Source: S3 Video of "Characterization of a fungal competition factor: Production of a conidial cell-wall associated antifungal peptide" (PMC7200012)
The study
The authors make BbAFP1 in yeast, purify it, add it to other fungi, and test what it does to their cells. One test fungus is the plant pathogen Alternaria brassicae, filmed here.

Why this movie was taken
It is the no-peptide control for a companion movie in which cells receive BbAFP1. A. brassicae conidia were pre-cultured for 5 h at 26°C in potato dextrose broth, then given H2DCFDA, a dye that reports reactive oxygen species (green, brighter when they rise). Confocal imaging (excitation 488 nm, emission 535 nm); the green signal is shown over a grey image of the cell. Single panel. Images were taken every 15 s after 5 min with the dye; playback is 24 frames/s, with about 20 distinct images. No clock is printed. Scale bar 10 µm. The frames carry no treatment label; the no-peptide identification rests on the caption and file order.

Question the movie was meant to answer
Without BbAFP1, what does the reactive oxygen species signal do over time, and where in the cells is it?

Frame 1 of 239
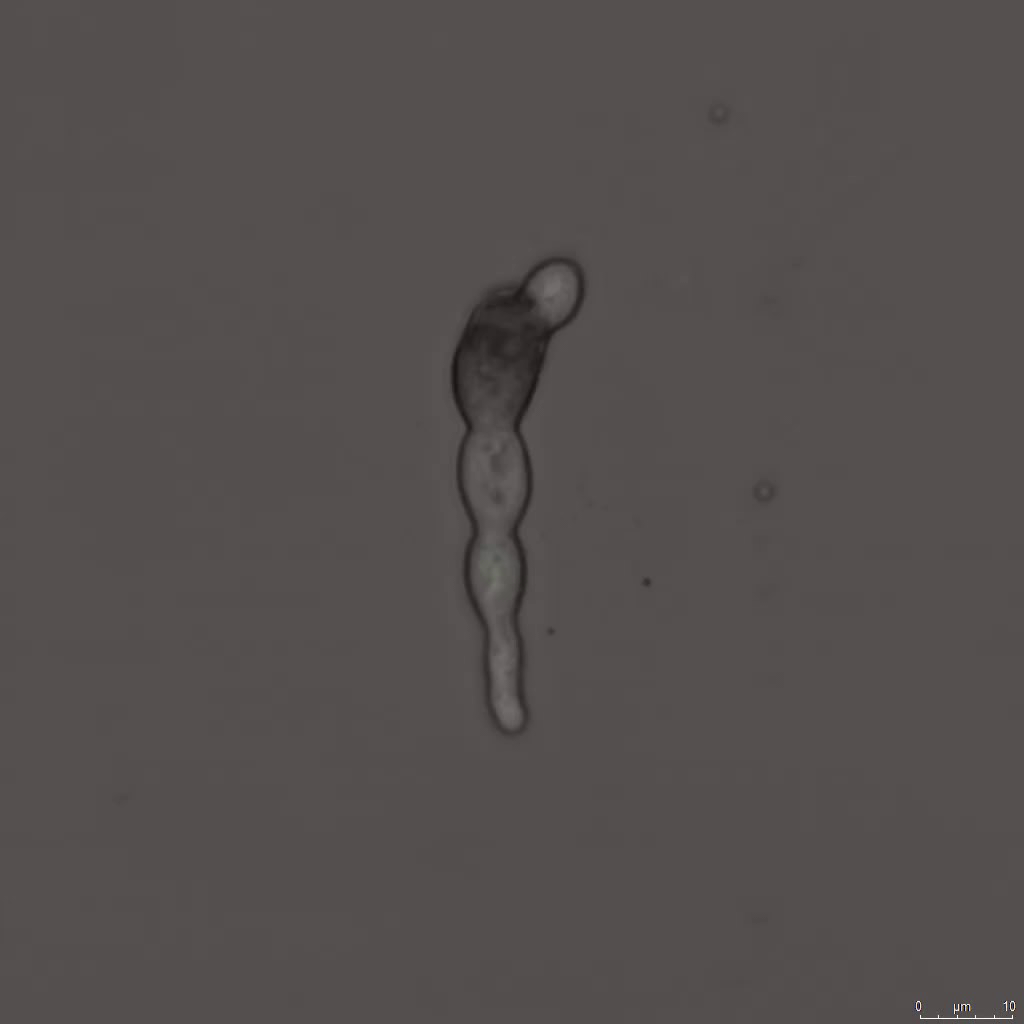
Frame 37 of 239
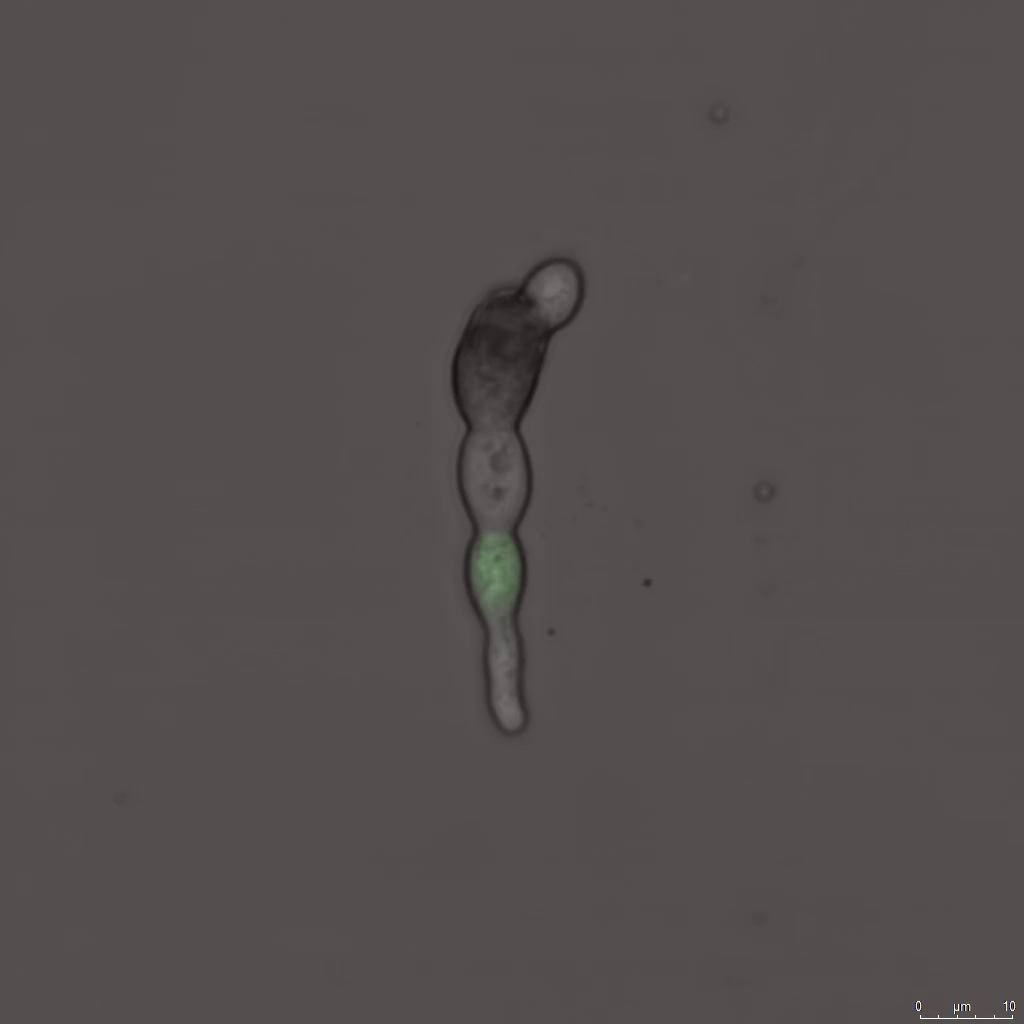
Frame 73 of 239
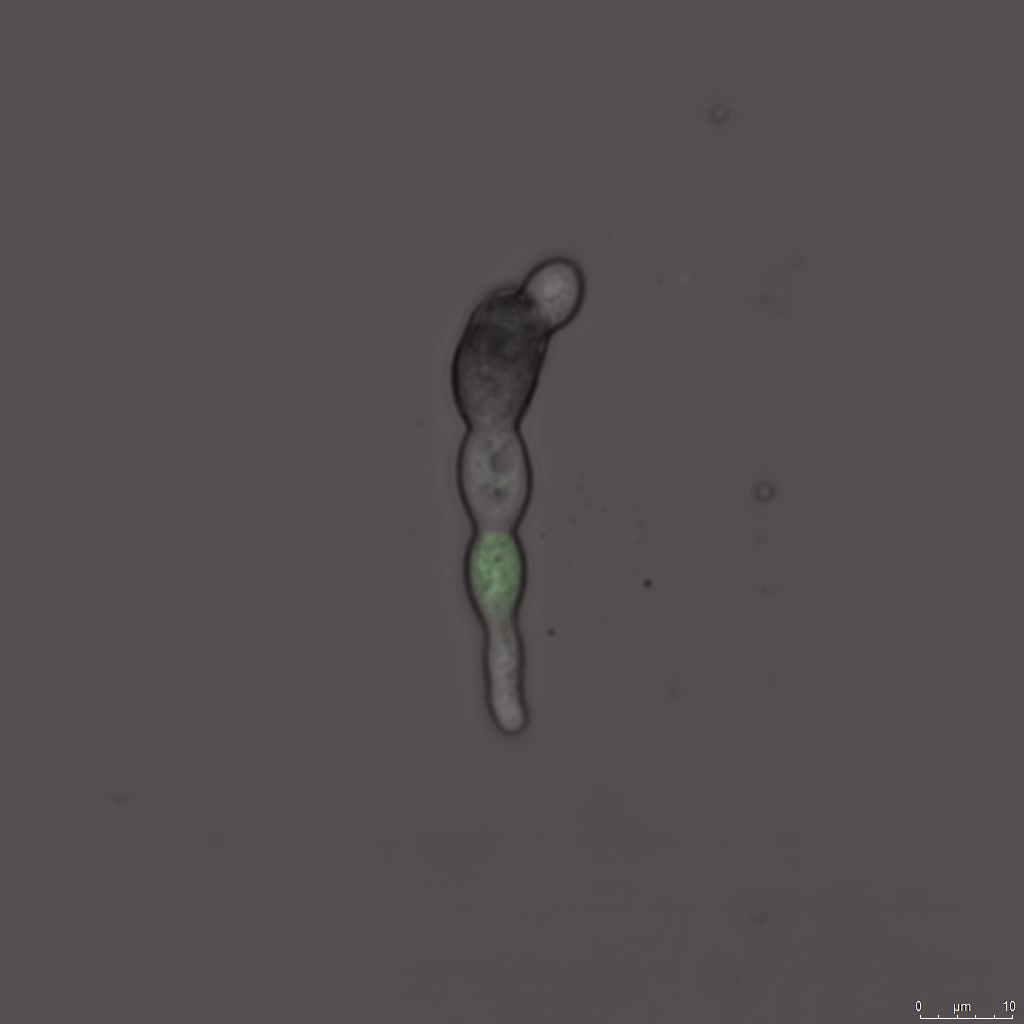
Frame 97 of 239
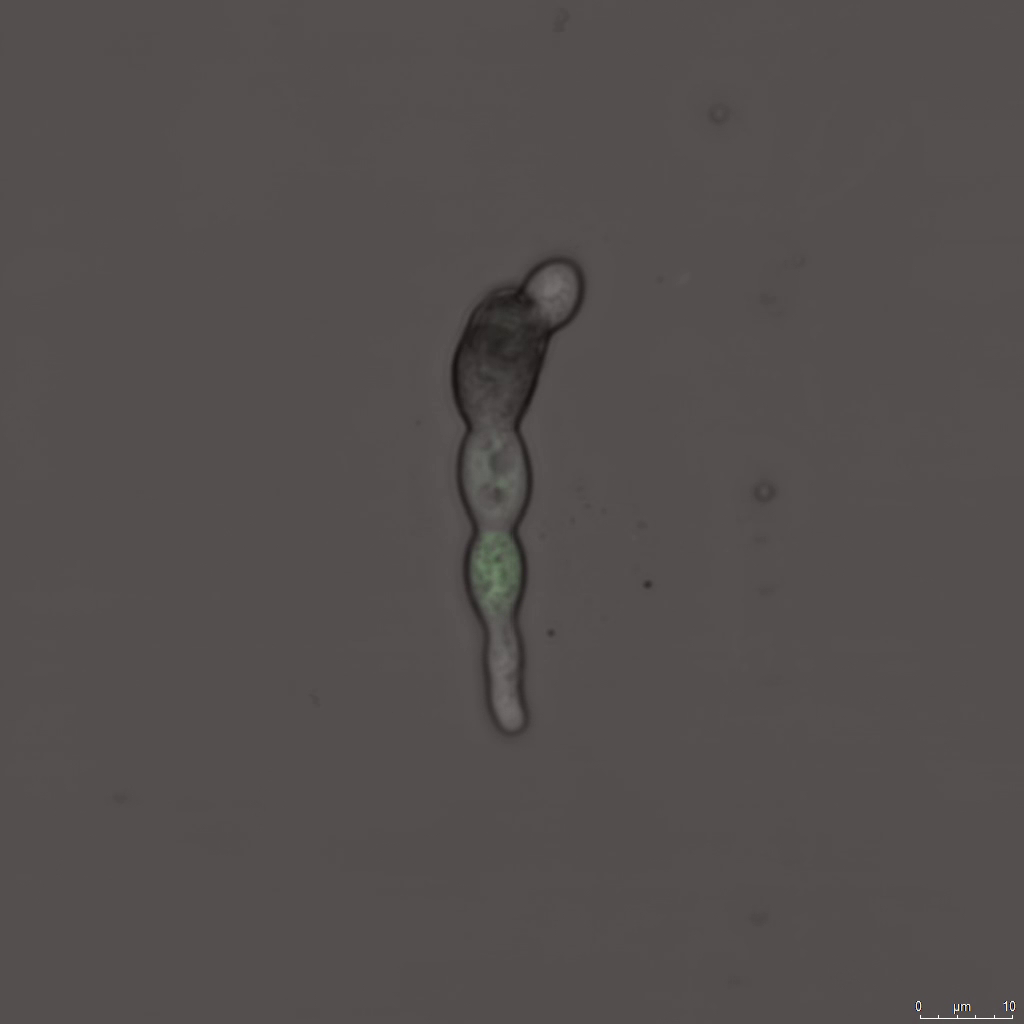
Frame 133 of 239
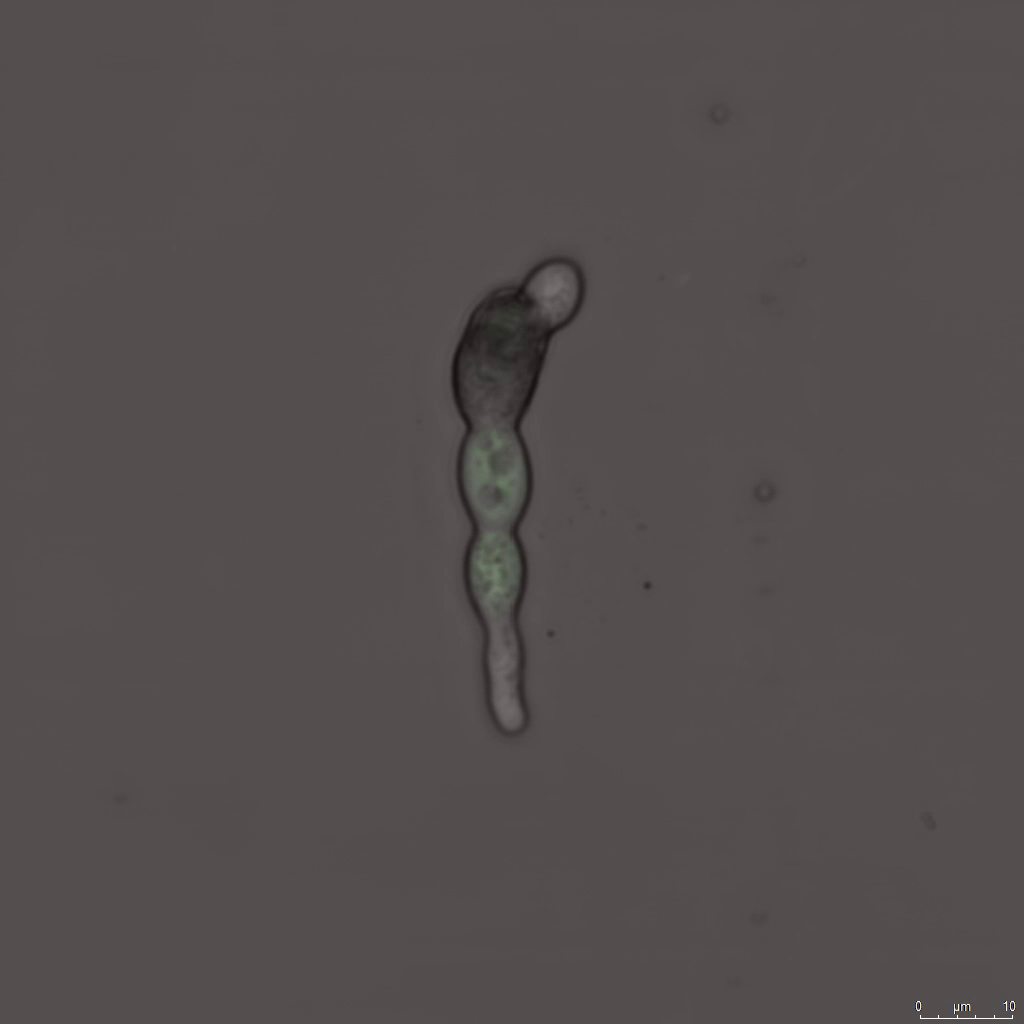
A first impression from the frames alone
Oxidation takes off only after scanning starts, with a lag then a steep rise. The frames show faint signal after about 5 min in dye, little gain in the first interval, then a steep rise to near-maximum by about 45 s. A signal this low after minutes in dye that climbs within a few 488 nm scans suggests that imaging helps trigger it. It is known that oxidised DCF can photosensitise and promote further dye oxidation, which could give such an accelerating rise. It is inference that the light drives it here; a real peroxide burst or late dye de-esterification would also fit. This matters because the movie is the baseline for judging the peptide, and part of that baseline may be made by the measurement.

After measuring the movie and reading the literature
Untreated spore's dye signal climbs once filming starts
In one fungal spore given no peptide, one cell's oxidation-dye signal was very weak at the first picture and rose about nine-fold in 45 seconds, but the reported slow start depends on how the compressed video is measured, and the film cannot show whether the laser caused the rise.

The decisive tests, an unscanned sister spore or a second scan interval, are not in these films, so whether light causes the rise stays open.

The film shows one germinated Alternaria spore in an oxidation-sensing dye without peptide. One of seven measured regions, the pale cell beside the narrow extension, brightens at once: from 2.2 to 20.0 colour units in three 15 s steps, a peak at the fifth scan, then a fall to a fifth of that. Bud, extension tip and background stay at zero, and nothing saturates. The rise is real.

The reported lag is doubtful. Colour steps are 2.8, 8.4 and 6.6, but brightness of the same pixels steps by 5.4, 6.9 and 5.7, near a straight ramp, while other regions barely move. A simulated encode shows that brightness tells the two cases apart and favours the ramp. Evidence against this correction: the simulation did not reproduce the low colour value, so a brief transmitted-light change is possible, and in the peptide film the first step is small in brightness too, 13 then 34-40, though onset within that interval would explain it. Acceleration, the main hint of a self-amplifying dye reaction, is therefore not established.

What survives is a coincidence: in two of two dye films the first responder is near zero at the first scan, after 5 minutes in dye, and climbs immediately. Fig 3C shows the same dark 5 min panel. A light trigger predicts this; so does starting to film when signal appears, or a display black level. The peptide film's green may also include the FITC label named in its caption.

Against a simple light trigger, regions scanned alike differ widely. At one threshold, the two bright cells here cross at scans 1 and 8, and six regions in the peptide film cross at 2, 4, 5, 8, 13 and 13. Scan number alone does not set onset; differing dye loading or oxidant balance would, with or without light. I put ordinary cell-specific dye conversion at about 50% and a material light contribution at about 35%.

The paper calls the control signal weak and persistent. Its figure and the passages read neither plot the control's rise nor mention a light control. The nearest paper opened, PMC3003266, reports laser-linked DCF onset within seconds in lichen algae lacking nitric oxide. What would be new is only the organism, and that is unproven. The practical point is modest: this control spore is not flat, though its display signal stays near 20 units against more than 160, saturated, in the peptide film, with gain settings not stated in the passages read.

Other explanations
1. Light drives or helps the rise (photo-oxidation, DCF-sensitised chain, light stress): about 35%. For: near-zero first scan in 2 of 2 H2DCFDA films; published DCF onset within seconds under a confocal laser in lichen algae; S2's smaller first step; slow sigmoid rises in later cells; and changes in vacuole texture in S3's upper cell from scan 4, which could be stress. Against: onsets differ by up to 11 scans under one raster (S2, scans 2 to 13); luma in S3 gives little acceleration; S2's left cell is almost linear after its first step. Unequal dye loading could rescue it. Scan number and clock time are fully confounded.
2. Genuine peroxide burst in one cell: about 10%. For: fast, confined. Against: no scavenger or inhibitor; DCF is not peroxide-specific (established knowledge).
3. Focus or drift: under 5%. Other regions change by at most about 1 luma unit over scans 1-4, although the extension base gains 1.8 by scan 4 (a smaller box next to the bright cell, so light or block spill is likely) and the upper cell's vacuoles change texture.
4. Codec or display threshold, or transient transmitted light, as source of the lag only (not of the rise): likely contributor, unproven.
Later fall in the lower cell (4-21% per scan): bleaching, efflux or transfer, unresolved.

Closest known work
Nearest: PMC3003266 (opened passages). In lichen thalli given an NO scavenger, the confocal laser caused 'DCF fluorescence onset within seconds'. Same: DCF signal beginning under the confocal laser. Differs: chlorophyll-bearing algae with NO removed. Left as new here: only a possible, untested instance in one untreated Alternaria spore.
PMC9329753 (opened passages): DCFH2-DA autoxidation and oxidation by photochemically made ROS; hepatocytes.
PMC8147027 (opened passages): DCF efflux to about 50% by 20 min; bears on the later fall.
PMC7718758 (opened passages): cumulative excitation dose slows yeast growth, with a threshold; no DCF.
PMC13207606 (opened passages): related Beauveria peptide, CM-H2DCFDA burst peaking at 10-20 min at the higher doses, plate reader, normalised to untreated controls.
PMC4893053 (opened passages): dye-assay limits with TBBPA; no light passage retrieved.
That DCF can photosensitise its own formation is background I did not find in an opened paper.

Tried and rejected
Misplaced boxes corrected (S3: checks replaced by 16; S2: a check replaced by 19). A check ran out of memory; first synthetic encode returned nothing, rerun smaller. The logistic fit to five points is not evidence of autocatalysis. Equal-threshold onset test added: S3 lower 1, upper 8; S2 2, 4, 5, 8, 13, 13; my earlier spread of S2 onsets (to scan 12) used first detectable signal. Luma onsets are unreliable for weak regions: S2 'bot' jumps 3.4 at scan 2 without colour, and S3 extension base, extension tip and bud drift by 1.6-6.5 over the film, so late luma is not used as fluorescence. S2 saturates (G=255) from scan 5, so its plateaus are unusable. Colour dead zone as full cause of the lag: not reproduced. The searches surfaced no paper testing scan-driven DCF onset in fungal spores.

